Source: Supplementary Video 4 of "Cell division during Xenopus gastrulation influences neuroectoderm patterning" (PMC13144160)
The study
The authors ask what cell division contributes to forming and patterning the neural plate and dorsal mesoderm in Xenopus laevis, using division-blocking drugs and live imaging of transgenic embryos.

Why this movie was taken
To follow surface nuclei in one of three regions imaged at different rotation angles, here the right-ventral non-involuting marginal zone. It is a whole untreated embryo of line Xla.Tg(CMV:hist2h2be-GFP; CMV:mRFP). Histone H2B-GFP (shown white) marks nuclei and chromosomes. Light-sheet microscopy, 20x, 488 nm excitation, 3 µm between planes; deep layers are not captured. Animal pole up, vegetal pole down. Stage 10.5 to 15, one image every 3 min, 200 frames, about 10 h. Single panel; no scale bar or clock.

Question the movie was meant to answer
Where, when and in what orientation do cells divide in this region, and how do the cells move?

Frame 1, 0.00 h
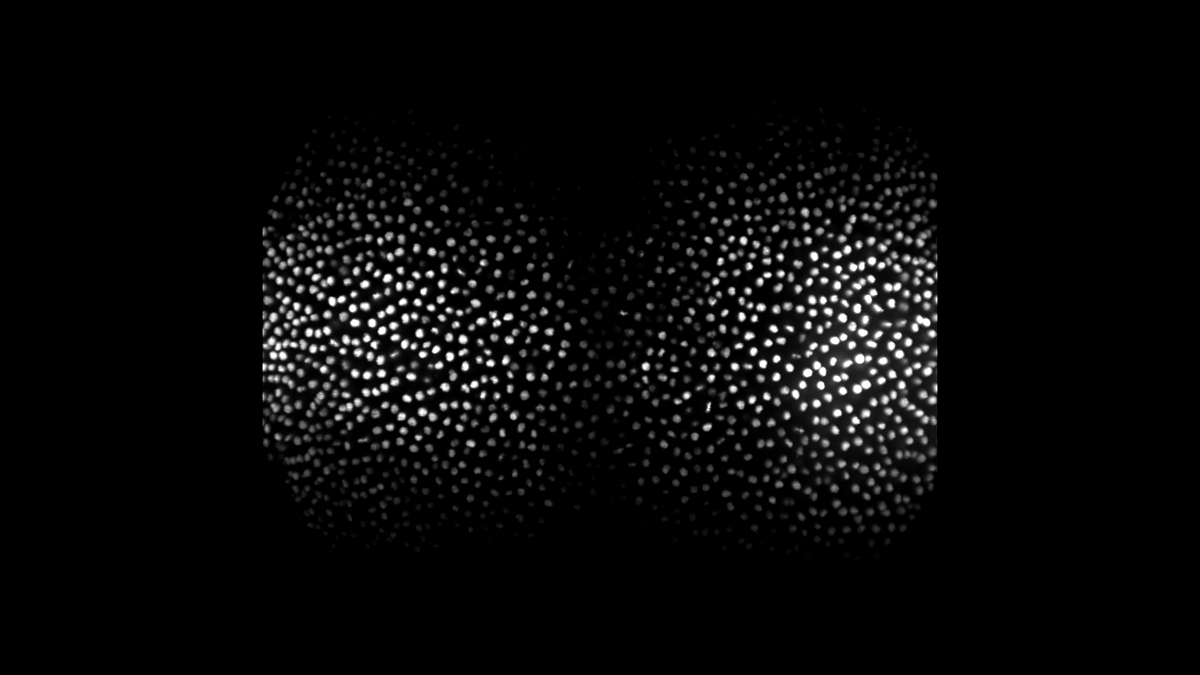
This is the outer epithelium of an early *Xenopus* gastrula, where histone H2B-GFP marks each nucleus and, during mitosis, its condensed chromosomes. The non-involuting marginal zone is the belt between the animal cap and the tissue that rolls inside. From other work, its cells stay on the surface and spread vegetally by epiboly as the mesendoderm involutes. Ventrally they mostly become epidermis, while their dorsal counterparts contribute to the neural plate. After the mid-blastula transition, cell cycles lengthen and lose synchrony, so divisions add ever smaller cells to a sheet that is also stretching. The movie asks where, when and along which axis these cells divide, and how they move meanwhile.

At the start, the sheet is continuous and mostly in interphase: rounded, sometimes lobed nuclei sit well apart, each probably standing for one surface cell. Scattered among them, a few cells have compacted their chromatin into thin, bright bars, consistent with metaphase plates seen edge-on. Their neighbours remain in interphase, so division is already asynchronous, with no obvious mitotic cluster. The bars point in different directions, and since spindles lie perpendicular to plates, no shared division axis is evident yet. The dim central band probably reflects uneven illumination, because nuclei continue through it. One frame cannot show movement.

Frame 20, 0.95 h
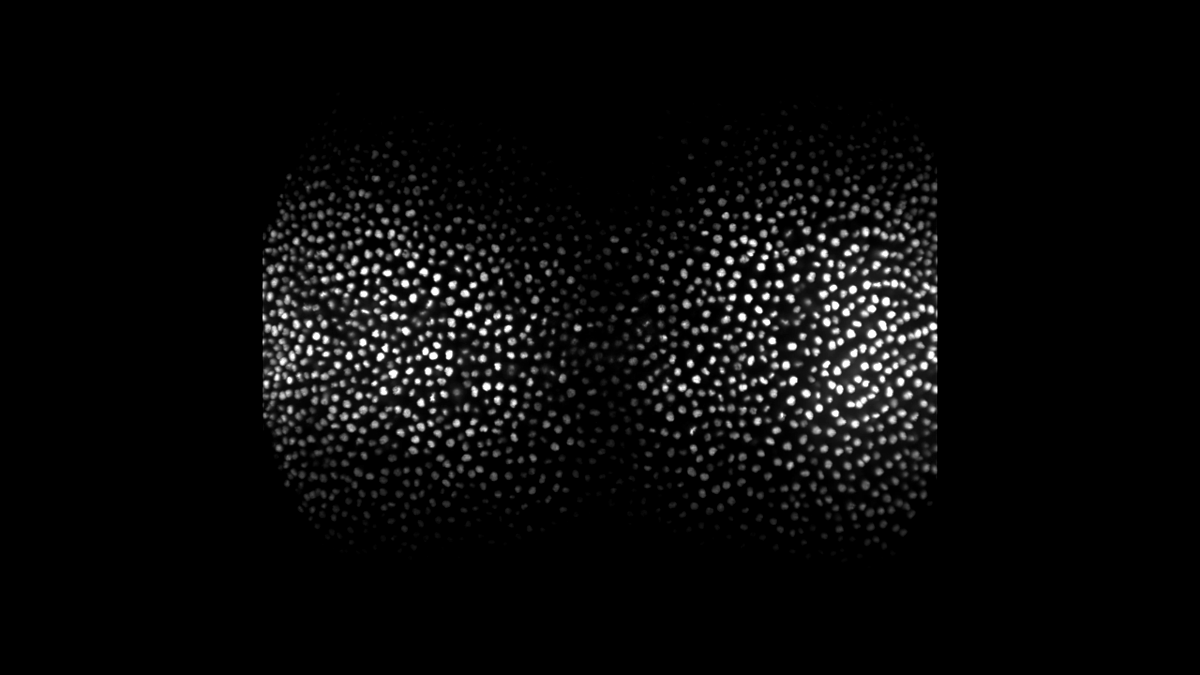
Cells in this epithelium keep dividing one at a time while the sheet stays intact and begins to lengthen along the animal-vegetal axis. Compact bars and close pairs come and go among interphase neighbours within about 10 min, as expected if each cell passes through metaphase and anaphase quickly; at least 8-13% of cells divide per hour. No wave forms, and dividing cells lie no closer together than chance, which supports asynchronous cycles. The bars point in varied directions, but somewhat more of them lie across the animal-vegetal axis than along it, so spindles may lean weakly toward that axis.

Neighbouring nuclei shift together by about one cell spacing rather than scattering, which fits cells held by junctions in a coherent sheet; embryo rotation could account for that shared part. It cannot account for the sheet lengthening by 5-11% from animal to vegetal while hardly widening, which fits epibolic stretch. The ventral side (identified by comparison with companion views, apparently of the same embryo) moves vegetally a little, by about two spacings at its edge, and nuclei there form more obvious curved rows, perhaps because the sheet is strained locally. Smaller nuclei between larger ones are probably recent daughters, although some dim ones may lie slightly deeper.

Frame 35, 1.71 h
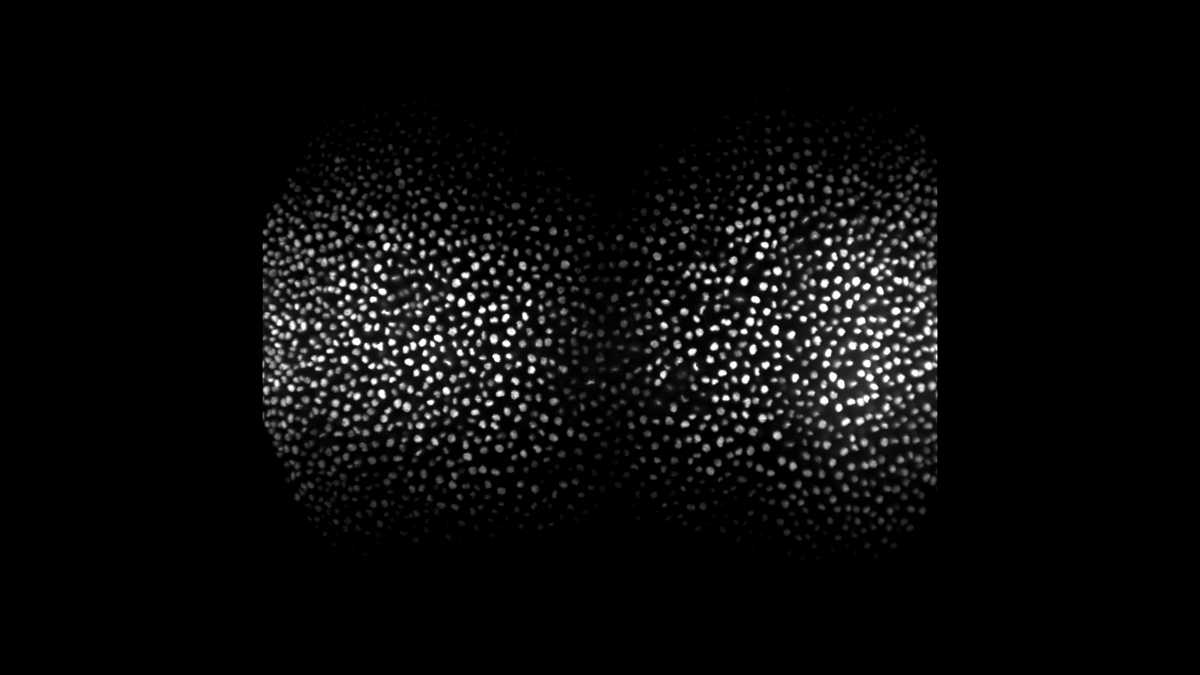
Cells in this epithelium divide at close to their fastest rate, about 11% of them per hour, and the sheet becomes more finely divided: more small or elongated nuclei sit between larger, rounder ones, most clearly on the dorsal-side flank. That fits a growing share of recent daughters, since division without growth splits each parent's volume, though deeper nuclei coming into view could add to the impression. No wave crosses the field, but timing is not independent either: near-simultaneous mitoses in close neighbours are nearly twice as common as chance predicts, perhaps because sister and cousin cells inherit similar cycle timing. Their plates show no strong shared orientation.

The curved rows on the ventral-side flank loosen and re-form as straighter, shorter rows before becoming less distinct. I would therefore weaken the earlier link to local strain: the rows may be only temporary packing, reshuffled as cells divide and neighbours make room. Most of the sheet drifts together by about one cell spacing toward the animal pole, opposite to what epiboly would give, so this is probably the embryo tilting. Beneath it the tissue still lengthens slightly, by 2-4%, from animal to vegetal.

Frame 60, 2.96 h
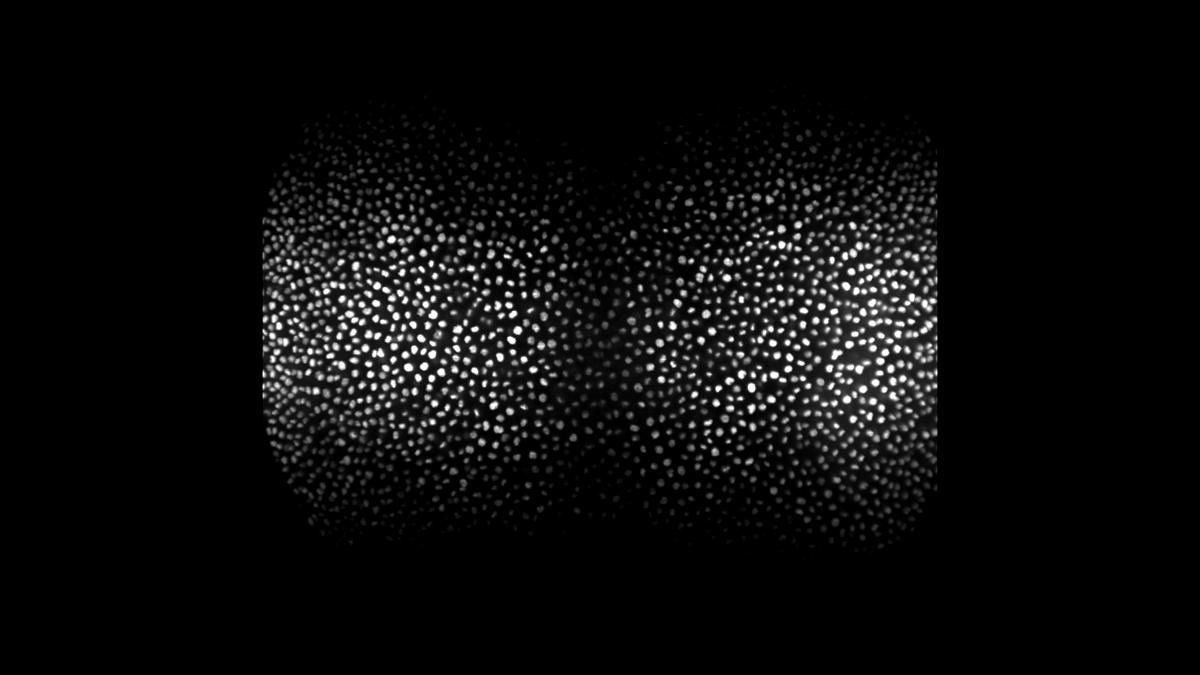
Divisions are visibly subdividing the epithelium. On the ventral-side flank, which still had many large, well-spaced nuclei, smaller and closer-set nuclei gradually replace them, with no sudden jump that would suggest a synchronous round. Division there now runs well ahead of the dorsal-side flank, which divided earlier, so the two sides reach similar cell numbers at different times. This strengthens the earlier reading of reductive division: cells split without regrowing between cycles, and from other work in *Xenopus*, nuclei shrink as their cells do. The followed patches expand by 4-9%, so the higher density comes from added cells, outpacing the stretch, and not from local convergence; deeper nuclei showing through could still contribute.

Large nuclei remain scattered among small ones, so neighbouring cells are probably at different points in their cycles or have divided different numbers of times. Compact bars and close pairs appear without a clear common axis. The nuclei stay evenly dispersed and no gaps open, consistent with daughters being accommodated within an intact sheet. The sheet lengthens another 4-7% from animal to vegetal while staying nearly in place, so it stretches as epiboly predicts even though no sustained vegetal flow crosses this region yet.

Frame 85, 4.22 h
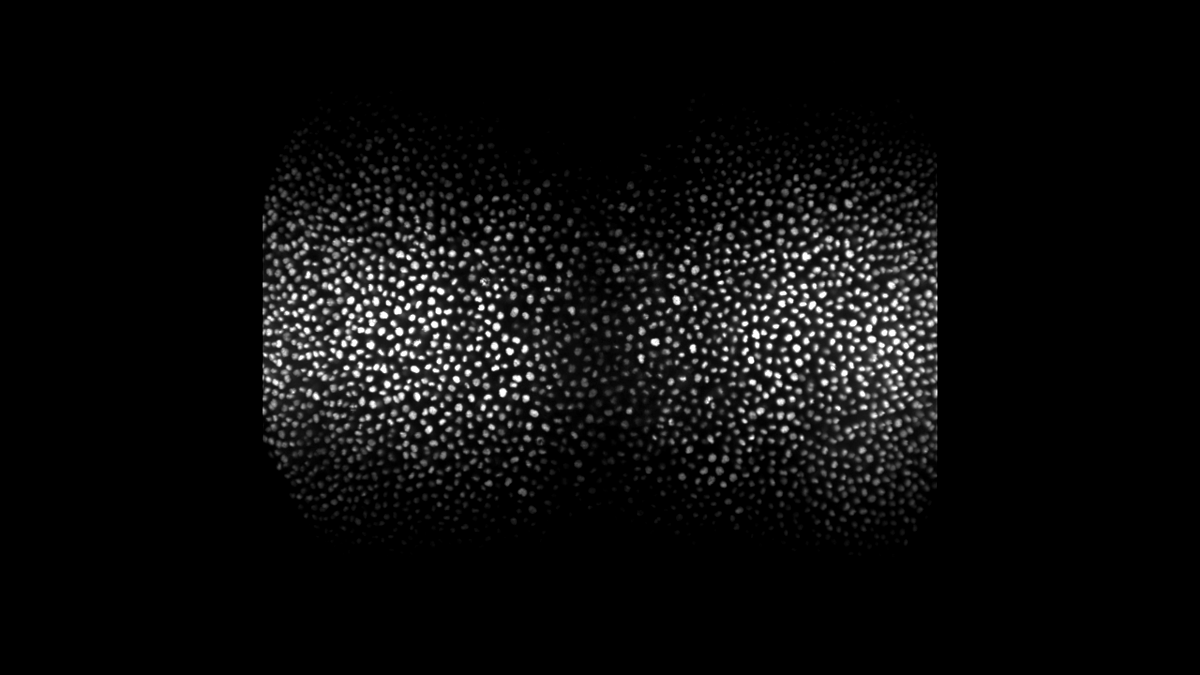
The epithelium starts to move as a whole. From about 3 h the ventral-side flank and the middle of the field stream vegetally, by about five cell spacings over the interval on the ventral side, while the dorsal edge barely moves or edges toward the animal pole. The sheet therefore swings around a pivot near the dorsal-side flank, turning by roughly 10 degrees. A companion view of the dorsal side, apparently of the same embryo, moves toward the animal pole at the same time. That combination fits the whole embryo rolling, dorsal side up and ventral side down, better than epiboly, which should carry every side vegetally. From other work, *Xenopus* embryos rotate freely as their centre of gravity shifts during gastrulation (PMC10239386).

Subdivision continues, at about 5% of cells per hour. On the ventral-side flank the larger nuclei thin out and smaller, often oval nuclei fill the sheet, matching the other flank; the change is gradual, so lagging cells probably divided without sharing a mitotic round. Plates have mixed axes, with at most a weak lean toward animal-vegetal division. A few nuclei look coarsely speckled, perhaps chromatin condensing before mitosis, though dying cells could look similar. The short rows lose their alignment again, supporting temporary packing, and no gaps open.

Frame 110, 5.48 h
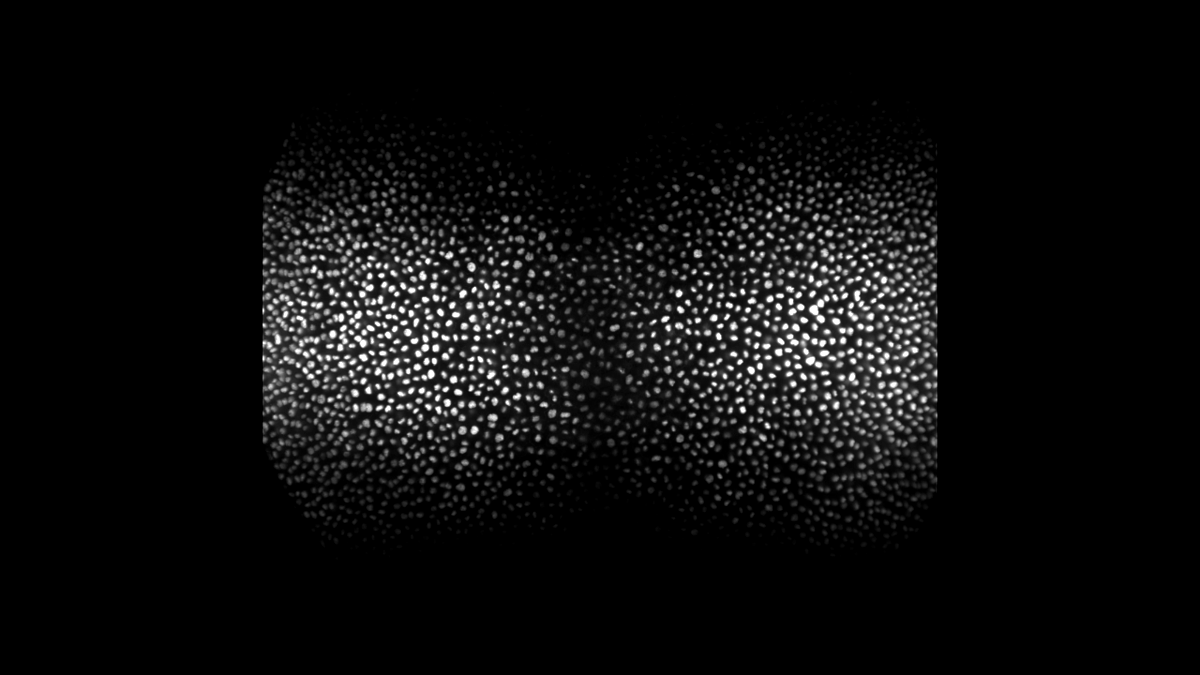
The epithelium keeps swinging as one coherent sheet. Its ventral side travels vegetally by another four to five cell spacings, a little more slowly than before, the dorsal-side flank by about two, and the dorsal edge stays put or slips toward the animal pole, so neighbours keep their places while the field turns by a further 5-10 degrees. Such a pivoting pattern, with the dorsal face of the embryo moving the opposite way in a companion view, is expected if the whole embryo is rolling. It does not mean that epiboly has stopped: within the turning sheet, patches lengthen a further 6-9% from animal to vegetal with little widening, a strain that rotation alone would not produce.

Division has slowed to about 4% of cells per hour, under half the early rate; compact bars and close pairs are scattered and brief, and an occasional coarsely speckled nucleus may be entering mitosis. Nuclear size and spacing change less than before, so rapid subdivision is easing as cell cycles lengthen. Many interphase nuclei are oval, but their long axes vary, so the lengthening of the tissue has not visibly aligned them, and the plates show no preferred axis. The sheet remains without gaps.

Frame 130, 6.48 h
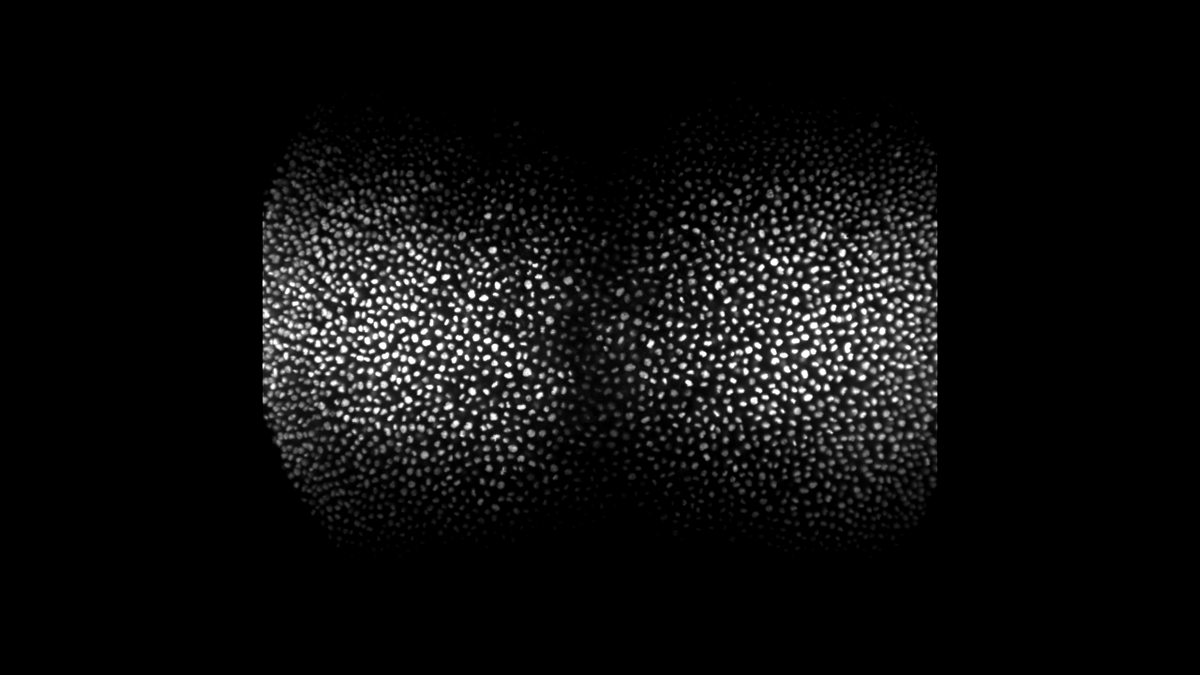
The epithelium goes on turning with the embryo, and the swing is gathering speed. The ventral-side flank moves vegetally by four to five cell spacings over the hour and the dorsal-side flank by one to two, while cells at the dorsal edge move toward the animal pole. Vegetal cells also slide dorsally, whereas animal cells stay level or slip the other way. This is a rotation about a pivot near the dorsal-side flank, not a uniform vegetal drift, and the dorsal face of the embryo climbs toward the animal pole at the same time in a companion view. Whole-embryo rolling explains this better than the blastopore drawing the sheet down.

Division adds little to the sheet now, with roughly 2-3% of cells dividing per hour. Isolated compact bars and a few coarsely speckled nuclei, perhaps entering mitosis or dying, come and go at scattered sites without a shared axis. Nuclear size barely changes, supporting the reading that cycles have lengthened. Spacing holds in the middle of the field; it widens toward the ventral edge and narrows toward the dorsal edge, much of which surface curvature would produce as the sheet turns. The animal-vegetal lengthening seen earlier has now stopped in the middle, so cells there are mostly carried along.

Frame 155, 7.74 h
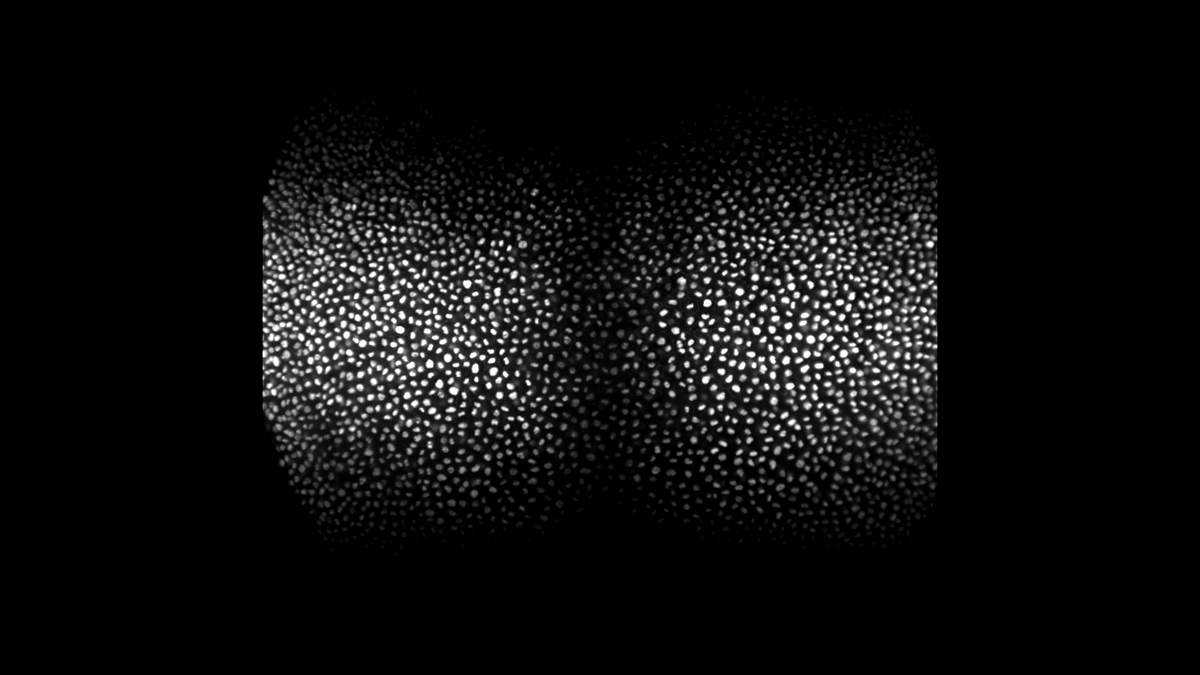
The embryo's roll reaches its fastest, carrying the ventral side of the epithelium vegetally by about nine cell spacings over the interval, with a peak of roughly eight spacings per hour before about 7 h and a clear slowing afterwards. The dorsal edge still moves toward the animal pole, and the dorsal-side flank turns by about 20 degrees. In companion views the dorsal face climbs toward the animal pole while the left-ventral side descends, so most of this motion belongs to the whole embryo. By elapsed time it is probably an early neurula with a nearly closed blastopore, when epiboly should be ending. From other work, a shifting centre of gravity makes free *Xenopus* embryos rotate (PMC10239386); displacement of the blastocoel by the archenteron is a likely cause that nothing here shows.

A real strain now accompanies the roll: in the middle of the field, where curvature matters least, the sheet widens by about 11% from dorsal to ventral without lengthening from animal to vegetal. Division is sparse, about 1-2% of cells per hour, with a few compact or paired chromatin masses and coarsely speckled nuclei at scattered sites and no common axis. Larger round nuclei persist among smaller oval ones, so cells still differ in cycle phase or division history, though some dimmer nuclei may lie deeper.

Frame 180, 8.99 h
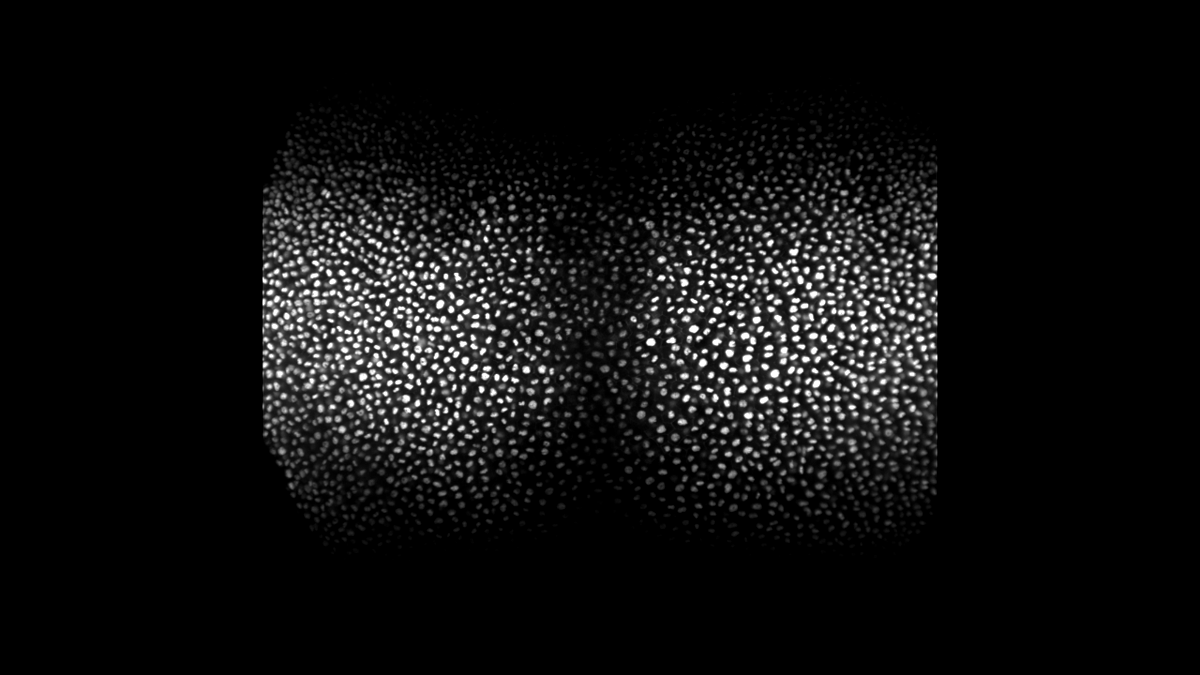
The epithelium changes from rolling with the embryo to sliding dorsally. Vegetal drift on the ventral-side flank slows by more than half, to about three cell spacings over the interval, while movement toward the dorsal side becomes the larger component across most of the field, six to seven spacings in its middle. In a companion view the left-ventral side slides the opposite way, also toward dorsal, and the dorsal face narrows, so a turn of the whole embryo cannot explain this part: epidermis on both sides is converging on the dorsal midline. Cells nearer dorsal move faster, so the sheet is stretched along that axis, by about 11% in the middle and 15-35% toward the ventral side, where curvature exaggerates it, with almost no change from animal to vegetal.

By elapsed time the neural plate is probably narrowing. From other work, *Xenopus* surface ectoderm moves toward the midline passively, pulled and stretched by neural plate morphogenesis (PMC9340557), and that fits here. Interphase nuclei are becoming longer and beginning to align with the dorsal-ventral stretch. Mitosis is rare, under 1% of cells per hour, with occasional bars, close pairs and hollow or speckled nuclei showing no common axis, so division does not explain the movement.

